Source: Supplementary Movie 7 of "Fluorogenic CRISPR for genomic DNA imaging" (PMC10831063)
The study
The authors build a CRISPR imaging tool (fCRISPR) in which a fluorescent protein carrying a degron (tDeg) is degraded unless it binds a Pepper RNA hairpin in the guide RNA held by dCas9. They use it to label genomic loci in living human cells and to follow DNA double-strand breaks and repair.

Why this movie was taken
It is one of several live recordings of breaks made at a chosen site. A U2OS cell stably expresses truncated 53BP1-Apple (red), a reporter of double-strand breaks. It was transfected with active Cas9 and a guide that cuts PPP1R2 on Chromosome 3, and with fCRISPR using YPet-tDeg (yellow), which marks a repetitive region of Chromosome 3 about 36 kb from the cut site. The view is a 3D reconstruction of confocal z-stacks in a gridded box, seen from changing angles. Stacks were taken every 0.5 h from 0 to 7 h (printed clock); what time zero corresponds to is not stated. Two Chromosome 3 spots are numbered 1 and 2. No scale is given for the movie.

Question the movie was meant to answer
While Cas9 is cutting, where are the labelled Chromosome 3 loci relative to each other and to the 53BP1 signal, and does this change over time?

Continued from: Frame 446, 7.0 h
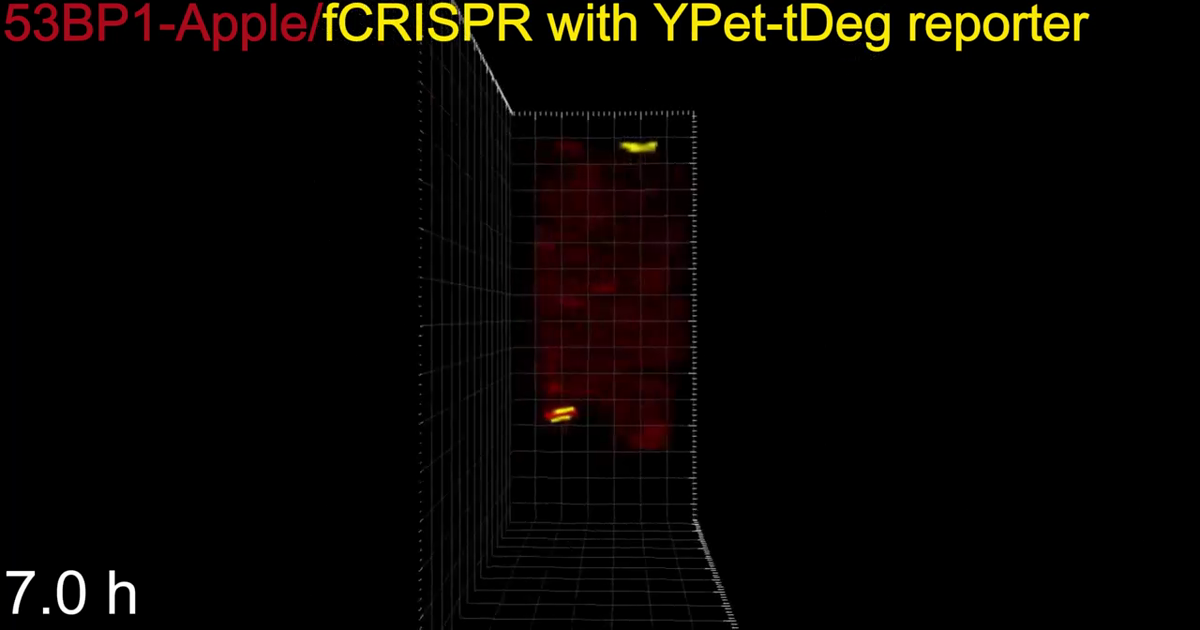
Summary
This U2OS nucleus carries three Chromosome 3 loci, probably three copies, lit by YPet-tDeg, which survives only when bound to Pepper guides held by dCas9. Active Cas9 cuts PPP1R2 about 36 kb away, and 53BP1-Apple reports breaks by gathering on the flanking chromatin. At 0.0 h a close pair lies at one nuclear end and a lone locus at the other, none with a clear focus. One of the pair gains 53BP1 at 0.5 h and its neighbour by 1.5 h, consistent with independent cutting. The pair is widest apart at 1.5 h, halves its spacing by 2.0 h as its 53BP1 merges into one apparent domain, and is closest at 3.5 h. 53BP1 is already well down at 3.0 h and leaves only a remnant, mostly overlapping the marks, at 3.5–4.0 h. The copies move apart again at 4.0 h; 53BP1 is strong again at 5.0 h, probably through recutting. At 6.0–7.0 h a wider gap separates the copies, with 53BP1 between them. Repair never visibly finishes, and the lone locus never gains a clear focus.

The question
The movie answers this partly. In matching face-on views the pair's spacing, as a share of its 1.5 h maximum, is about a third at 0.0 h, half at 2.0–2.5 h, a third at 3.0 h, a quarter at 3.5 h, half at 4.0–5.0 h, and three-quarters or a little more at 6.0–7.0 h. Turned views show that the closeness and the parting are real in three dimensions. 53BP1 appears at one locus, then both, bridges them, weakens and returns; it overlaps the marks only partly and often lies between them. Spacing and 53BP1 do not simply follow each other: the copies are closest when 53BP1 is low, and part further while it is strong. They also began nearly as close, before any focus. In the authors' companion recording of another cell, two loci that both carry foci keep roughly the same distance for hours. One cell without an uncut control cannot show that breaks caused the approach, and YPet cannot reveal joined DNA ends.

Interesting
First, 53BP1 falls from 3.0 h, is lowest at 3.5–4.0 h and is strong by 5.0 h. This could reflect accurate repair followed by recutting, and the companion recording also shows foci vanishing and returning at one locus. The dip is fairly certain, its cause is not. Switching Cas9 off at 3.5 h, while sequencing the target over time, would test it.

Second, the lone locus never gains a clear focus, although it carries the same repeats. Its PPP1R2 site may be inaccessible, mutated by an earlier indel, or cut and repaired between stacks. The absence is well supported, the reason a guess. Allele-specific sequencing and faster imaging could separate these.

Third, the nucleus changes from a rounded outline at 0.0 h to one with a clear notch by 2.5 h and two lobes by 5.0–6.0 h, with the damaged pair at a lobe tip. The reshaping runs alongside the pair's approach and could move the loci without any repair-driven clustering. The shape change is clear, the link uncertain. Tracking a lamina marker and undamaged loci, with and without cutting or cytoskeletal inhibitors, would test it.

